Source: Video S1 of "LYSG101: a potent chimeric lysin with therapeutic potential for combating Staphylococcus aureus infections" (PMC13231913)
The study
The authors characterise LYSG101 (ClyO), an engineered chimeric lysin, that is, a phage-derived type of enzyme directed at bacterial cell-wall peptidoglycan. They test it on staphylococci in culture, in biofilms and in infected mice.

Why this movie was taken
It is the live microscopy of bacteria exposed to the enzyme. Log-phase S. aureus ATCC 29213 cells were washed, attached to a poly-L-lysine-coated glass-bottomed dish and covered with buffered saline. Continuous capture was started, then LYSG101 was added to 100 µg/mL. The methods state label-free DIC imaging (100× oil lens, 1.5× optovar); there is no fluorescent marker. The first frame is a wide field of cells; the last is a much closer view of a few cells, so the file seems to contain more than one magnification or edited segment. Many frames are repeats; no clock or scale bar is visible in these two frames, and the frame interval, playback speed and moment of addition are not stated.

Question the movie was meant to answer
What happens, if anything, to the appearance of individual S. aureus cells after LYSG101 is added, and when?

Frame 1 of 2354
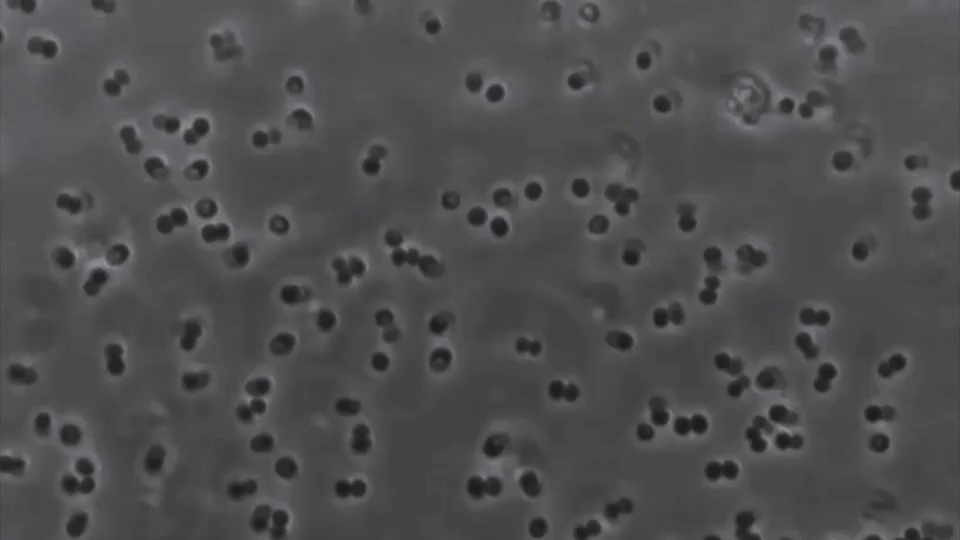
These are *Staphylococcus aureus* cells, spheres about a micrometre across, each enclosed by a thick peptidoglycan wall of glycan strands cross-linked through pentaglycine bridges. That wall resists a turgor usually put at around 20 atmospheres. A growing coccus builds a septum across its middle, then splits along it, and its own hydrolases help to part the daughters. LYSG101 attacks this wall from outside. Lysins of Gram-positive bacteria can do so because no outer membrane shields the peptidoglycan, and if enough bonds are cut, the membrane can no longer hold the turgor. The experiment asks whether, and when, individual cells give way.

At this point most cells look intact: they are compact and dark, and although the methods state DIC, the dark bodies with bright halos read like phase contrast, where darkness reflects dense, retained cytoplasm. Many are joined in pairs or small clusters, as expected of cells taken in log phase, when daughters have recently divided and not fully separated. The population is not uniform, though. Some cells are paler than their partners or have light centres, which could mean lost contents, or simply that they sit at a different focal height. Because the moment of enzyme addition is unknown, this frame is a starting reference rather than a proven untreated control.

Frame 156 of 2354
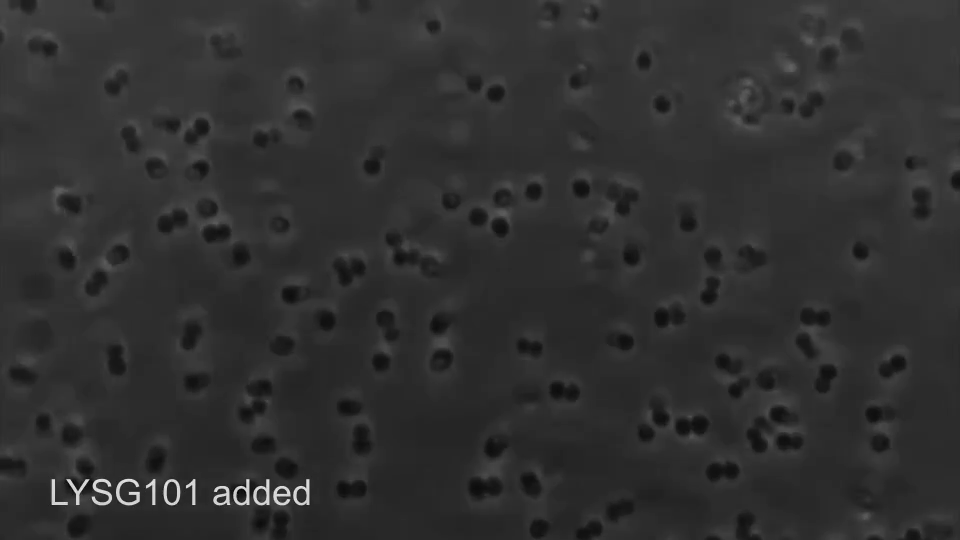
The cocci hold their contents and their places through this stretch, and the caption now announces that LYSG101 has been added. That settles the doubt in my first note: the earlier frames are probably the untreated baseline, so the pale or light-centred cells there cannot be put down to the enzyme. Nearly every dark cell and pair can still be found where it was, held by poly-L-lysine and still compact, with no clear wave of fading. The darkening affects background and cells together, so it reflects illumination, not denser cytoplasm. Some blurred partners beside sharp cells shift or disappear from view, probably loosely attached daughters swinging in the fluid or leaving focus, and a few cells look slightly paler, too ambiguous to call lysis.

Enzyme may be only just arriving. It must mix through the buffer, bind the wall and cut enough bonds before turgor can break a cell, and those early cuts would be invisible here.

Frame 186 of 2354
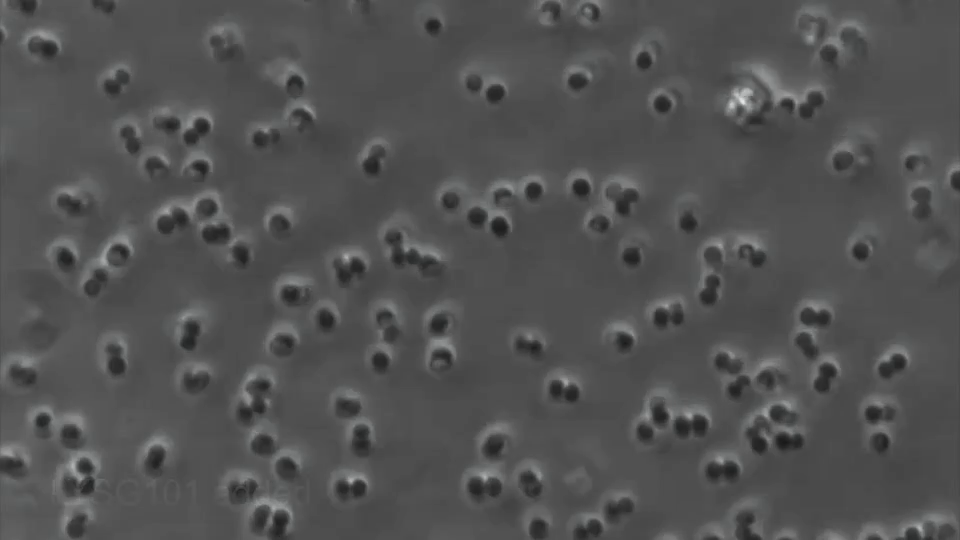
The cocci still hold their turgor and contents as LYSG101 goes in: the picture flickers and dims to near black, flashes blank and bright, then shows the same field, with nearly every coccus and pair where it was, compact and dark. The dimming is uneven across the field, while the caption fades smoothly on its own schedule through the bright flash. This fits a hand or pipette blocking the light path during the addition better than a simple edited fade, and it places enzyme delivery in or close to this stretch. A splice at the blank moment cannot be excluded, so the exact time of contact stays open.

Most walls therefore appear still strong enough to contain the cytoplasm, although LYSG101 may already be bound and cutting cross-links, which this contrast cannot show. A few cells look paler or light-centred, including members of pairs, but at least one coccus that looked pale and ring-like before is now filled and dark. A burst cell would not refill, and halos are stronger everywhere, so a change of focus or tilt probably explains much of this variation. Partners remain joined too, giving no sign yet that septal wall is being cut apart.

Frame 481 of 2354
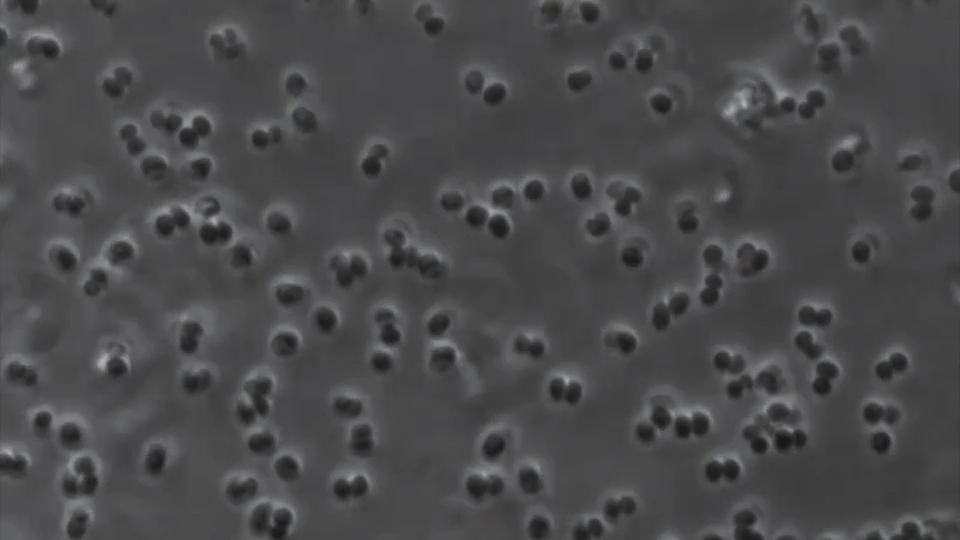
The population still resists: nearly every coccus keeps its dark, dense contents and its place, so most walls still carry the turgor although the caption says enzyme is present. The dark outlines do broaden, by a median of about 15% in area over this stretch, whereas they stayed constant before the caption. Walls losing cross-links could stretch in this way under pressure, but settling or a focus change could also broaden cells, so this is only a possible early effect.

One coccus, above a dark pair in the left part of the field, shrinks to a smaller, brighter-centred ring after a bright body drifts against it. It was already light-centred before the enzyme caption, though, so tilt or lifting off the glass is at least as likely as lost cytoplasm.

Elsewhere several light-centred or half-blurred cocci now look evenly dark, probably from settling or refocusing, which supports my earlier caution. A few pairs pivot, extra cocci come into view beside attached ones, and bright out-of-focus bodies drift past, so fluid still moves loose material. There is no wave of lysis.

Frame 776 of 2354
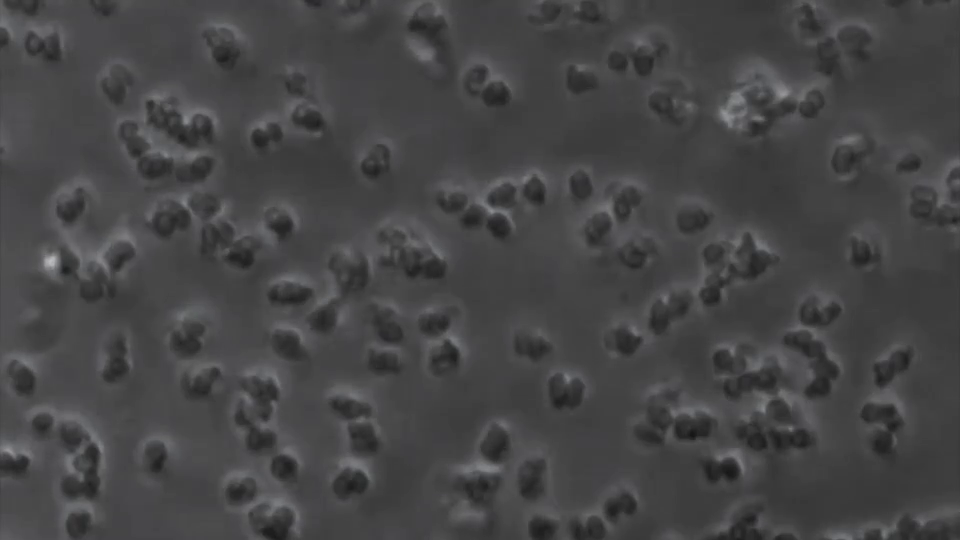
The population is now giving way: cocci across the field lose their smooth round outline and become greyer, lumpy or angular, often with a bulge at one side. The change starts in scattered cells and pairs while neighbours stay round, then spreads until most are affected. Half of the cells and clusters are midway through it by about frame 641, and nine-tenths pass that point between about frames 527 and 746. LYSG101 has probably cut enough cross-links that the walls no longer hold an even sphere against turgor, so membrane and cytoplasm push out at weak spots. The paling fits diluted or leaking contents. Cell-to-cell differences in wall and septum state, or in enzyme arrival, could explain the staggered timing.

Focus drift alone does not fit, because a few compact dark cocci persist beside altered ones. Loose cells or debris sticking to attached cocci could still account for some lobes. Most bodies remain in place, so this is deformation with partial loss of density, not disappearance.

The pale ring above the left pair becomes a broader grey body, so it too was not an empty shell.

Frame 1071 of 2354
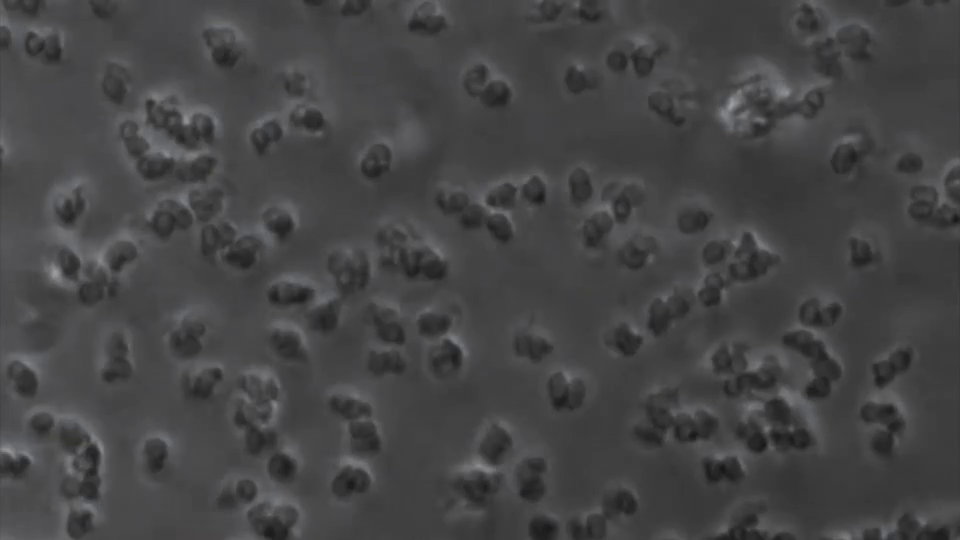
The deformed cocci have mostly settled into a stable state: the wave of shape change has nearly stopped, and almost every lumpy, grey body keeps its outline and place. This persistence argues against a passing focus change, though stuck cells or debris could still make some lobes. A likely reason is that once a weakened wall has yielded or leaked, turgor falls and little force remains to push the envelope further. They have not all faded to empty ghosts, so many probably retain dense cytoplasm or condensed remnants, but this contrast cannot show whether their membranes are sealed.

A few late changes continue. One dark pair in the upper left becomes lumpier and light-centred early in the interval and stays so, which fits slower wall failure or loss of contents, though tilt remains possible. A few compact dark cocci persist, so the response is still uneven. Hazy material drifts past, but none can be traced to a bursting cell.

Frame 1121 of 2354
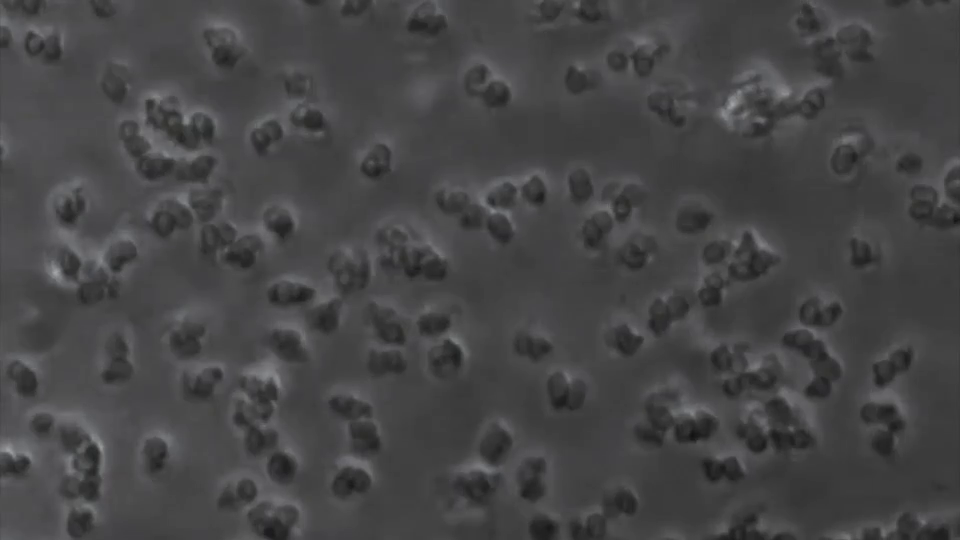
The deformed cocci stay in their plateau: almost every lumpy, grey body and compact dark cell keeps its outline, density and place over this short stretch. No coccus can be seen to burst or fade to a ghost. This supports the idea that walls which yielded earlier now carry little turgor, so nothing drives the envelopes further. LYSG101 may still be cutting peptidoglycan, but loss of wall without pressure behind it would barely alter this contrast.

One coccus toward the upper right, beside the large bright clump, is ring-like with a paler partner, but it had that form before this stretch began and its contrast only flickers. Its pale centre fits a cell that lost some cytoplasm earlier, or one that is tilted, and shows no new leakage now. The drifting haze thins without any visible link to a cell, so it is not evidence of released contents.

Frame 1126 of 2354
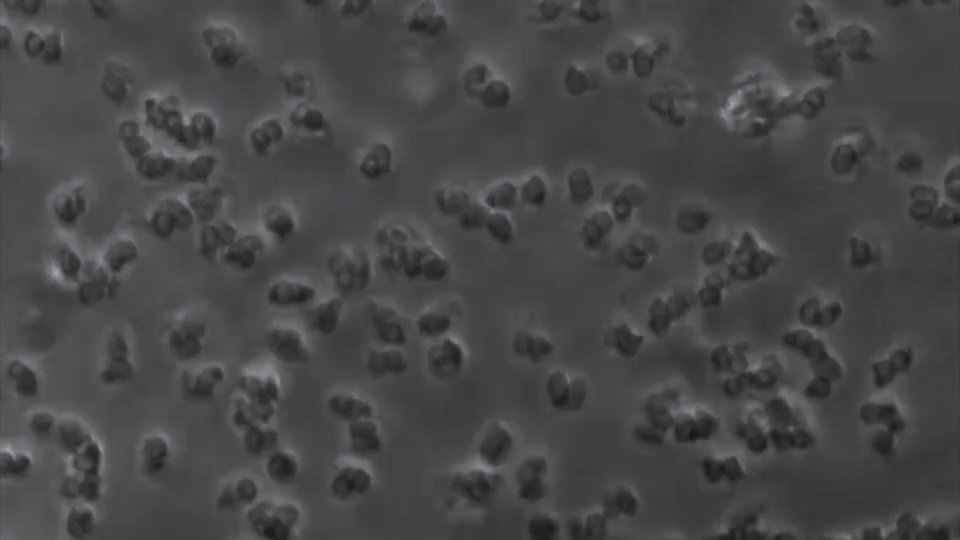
The cocci did not visibly change over these five frames: the lumpy, grey bodies and the few compact dark cells keep their outlines, density and partners, and none bursts, refills or detaches. So short an interval adds little to the plateau already described. It excludes a fast, synchronous collapse at this moment, but not slow wall cutting by LYSG101 or slow leakage through damaged membranes.

The ring-like coccus beside the bright clump toward the upper right neither pales further nor fills in, so its form looks like part of the plateau rather than a loss in progress.

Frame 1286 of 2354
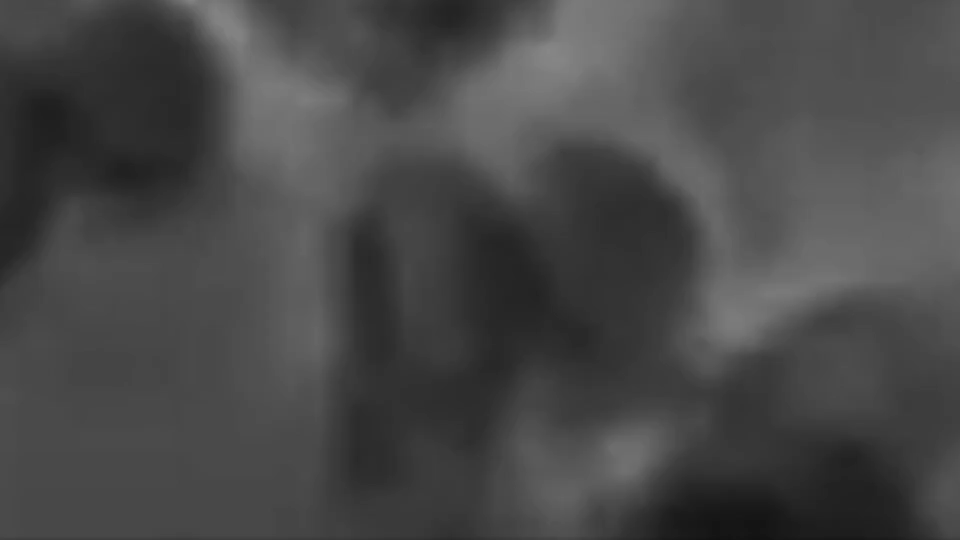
The wall of one coccus now gives way at close range, followed by its partner. The movie has cut to an enlarged replay of the pair in the left part of the field, beneath the pale ring: it restarts at about frame 401 of the wide view and runs roughly twice as fast. The round, dark cells are therefore the same bacteria before they deformed, after the enzyme caption, not recovered ones.

Both cells hold their round shape at first, although their joint dark outline grows by roughly a tenth, as a stretching wall would allow. Then the left one pales in its middle within about ten frames while its partner stays dark, so a shared focus shift is an unlikely cause. It next stretches away on its lower side as a grey extension with a dark edge, and shortly afterwards the partner fades just as quickly. The coccus at lower right sends out a pale lobe that keeps growing.

LYSG101 has probably cut the wall through at weak places, letting turgor push membrane and cytoplasm out. Paling and the weakening bright halo fit diluted or lost contents, though the blur cannot show whether membrane encloses the extensions. This supports my reading of the lobes in the wide field as bulges from the cells rather than stuck debris.

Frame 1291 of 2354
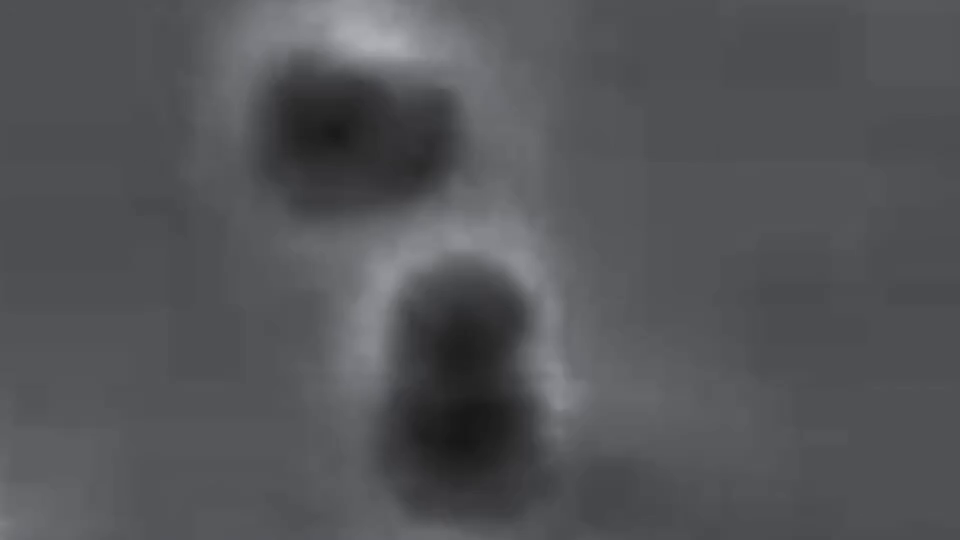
These cocci still hold their turgor and dense contents. The movie has cut to a second enlarged view with different cells, so the compact, dark bodies with bright halos are not the previous pair recovering. It replays two pairs already present in the wide field, starting around frame 225, shortly after the picture returned. LYSG101 had therefore been announced but the wave of deformation had not begun.

Two joined pairs are present. The lower pair narrows at a waist between two rounded, dark cells, as expected of daughters still linked at their division site. In the upper pair one partner is smaller and slightly paler, which could reflect tilt, focus or an early loss of density. No lobe or paling develops in these few frames. If LYSG101 is already cutting these walls, they still bear the load, and these pairs now serve as the reference for any later failure.

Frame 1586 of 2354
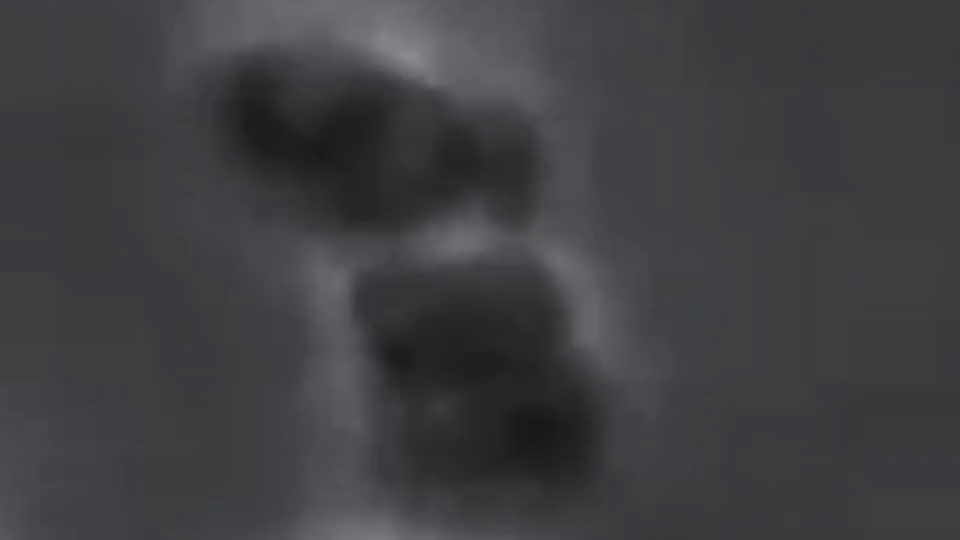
The walls of both reference pairs now fail, slowly at first and then abruptly. In the lower pair, the upper coccus gradually broadens while its partner stays compact and dark, then pushes a grey shoulder out on its upper left side. Next a faint grey lobe appears beside the smaller partner of the upper pair, quickly darkens and joins it. At almost the same moment the lower coccus of the lower pair loses its dark core: within about eight frames its centre pales from about a quarter to more than half of the background brightness. Grey material spreads from its right side, and dense material then reappears there. Afterwards the outlines nearly stop changing.

This sequence fits LYSG101 cutting cross-links until the wall stretches, then yields locally, so that turgor drives membrane and cytoplasm outward in a sudden step. The plateau probably follows as pressure falls. The shoulder and lobe arise away from the waist between daughters, so failure is not obviously confined to the division site.

The sudden core loss and weaker halos suggest dilution or partial leakage, although the background also darkens. The cells remain as dark, misshapen bodies with their partners still in contact, so the release is abrupt but incomplete, and the daughters do not separate cleanly.

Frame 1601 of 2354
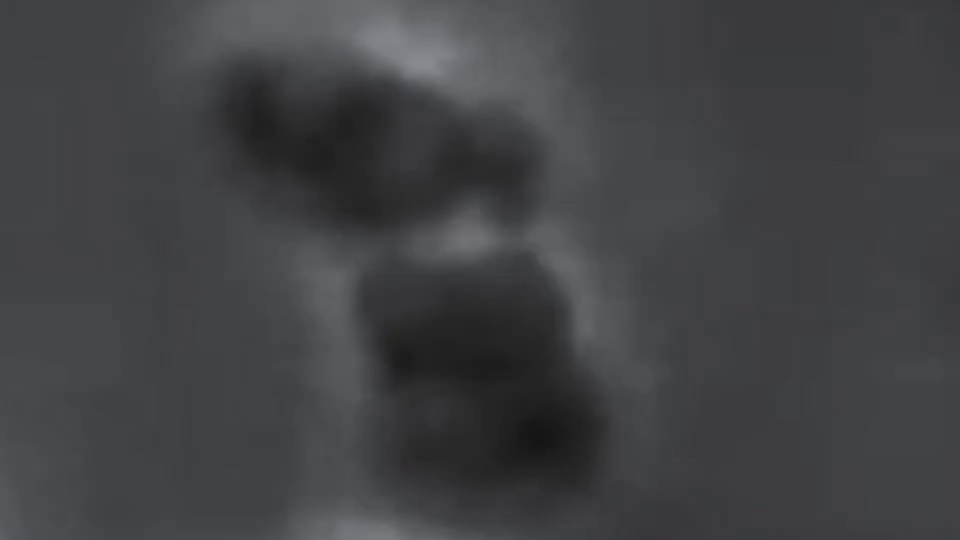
Both pairs stay in the plateau reached after their walls yielded, with no visible change beyond flicker. The lower pair keeps its broad upper coccus with the grey shoulder and its patchy partner with one dense core. The upper pair keeps its small projecting lobe, and no partners separate.

Because these bodies neither swell further, burst nor fade, the pressure that pushed them out has probably largely gone, although the interval is short and may include repeated frames. Their remaining darkness suggests that some dense material is still held inside, perhaps cytoplasm or condensed remnants. It does not show that the membrane is sealed or the cells alive, and slow leakage or further cutting by LYSG101 could continue unseen.

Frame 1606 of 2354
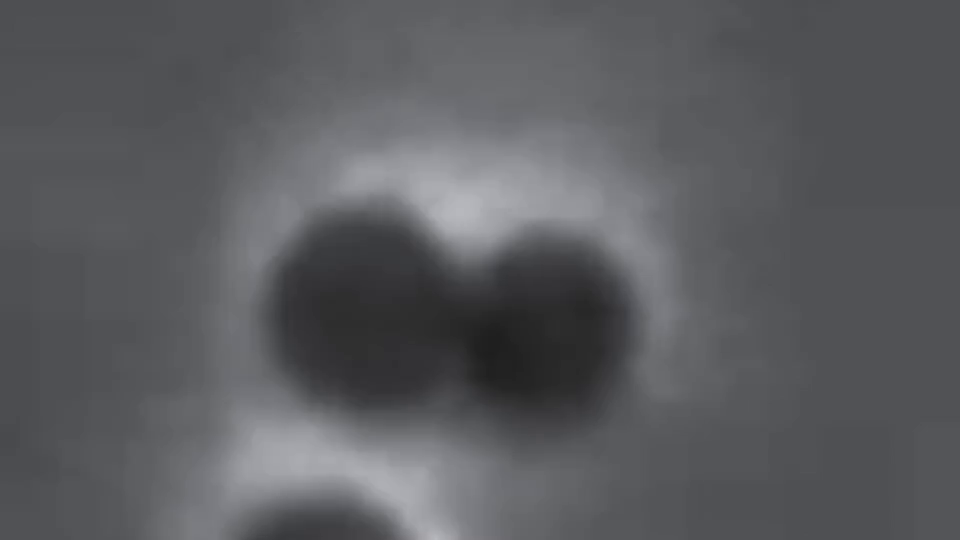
These cocci still carry their turgor behind walls that hold: a joined pair is smooth, round and dark inside a strong bright halo, with a third coccus partly in view below. The movie has cut to a third enlarged view, so these are different cells and not the misshapen pairs recovering. It again replays cells of the wide field from around frame 225, after LYSG101 was announced and before the population deformed.

The two partners meet at a narrow waist with a deep notch on one side, as expected of daughters that have divided but are still linked by wall at the division site. The left one is slightly larger and greyer than its partner, which could reflect growth, tilt or focus, and is too slight to call lost contents. No lobe, stretching or paling develops in these few frames. LYSG101 may already be cutting cross-links unseen, so this pair is a shape reference rather than a proven untreated control.

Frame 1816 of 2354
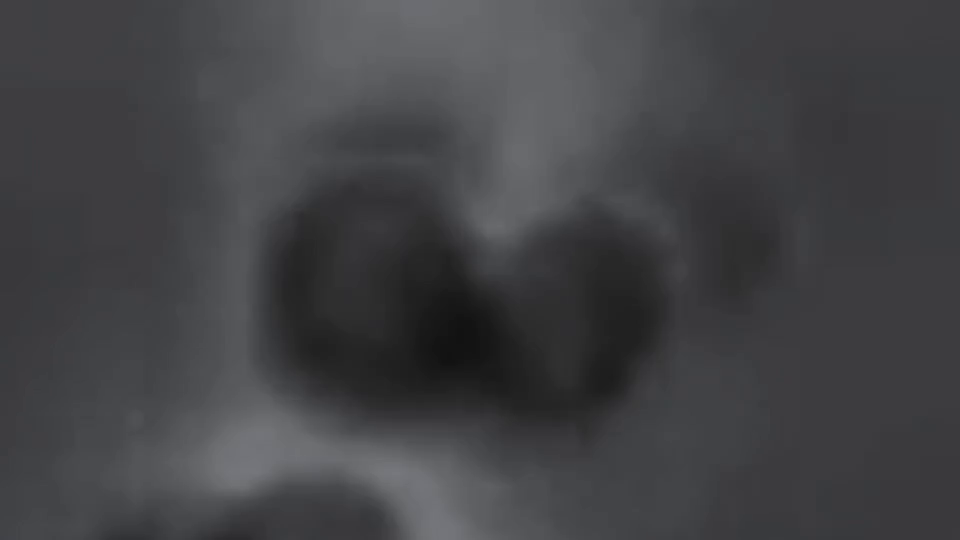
The walls of both partners give way late and quickly, after holding the pair round and dark for most of this interval. The left coccus first becomes slightly broader and less even along its upper edge. Soon after, a grey cap stands off its top, a fainter grey lobe lies beyond the outer side of its partner, and both interiors turn paler and uneven. The third coccus below also gains a grey extension on its left.

The long quiet phase followed by sudden change fits LYSG101 cutting cross-links unseen until weak places fail and turgor drives material out. The lobes could be membrane-bound cytoplasm or contents already leaking, which this blur cannot separate. A shared focus shift may add to the paling and weaker halo, but would not easily create lobes on different sides of each cell.

Both lobes lie away from the waist, where the darkest material remains and the daughters stay joined, so the division site is again not the obvious place of rupture.

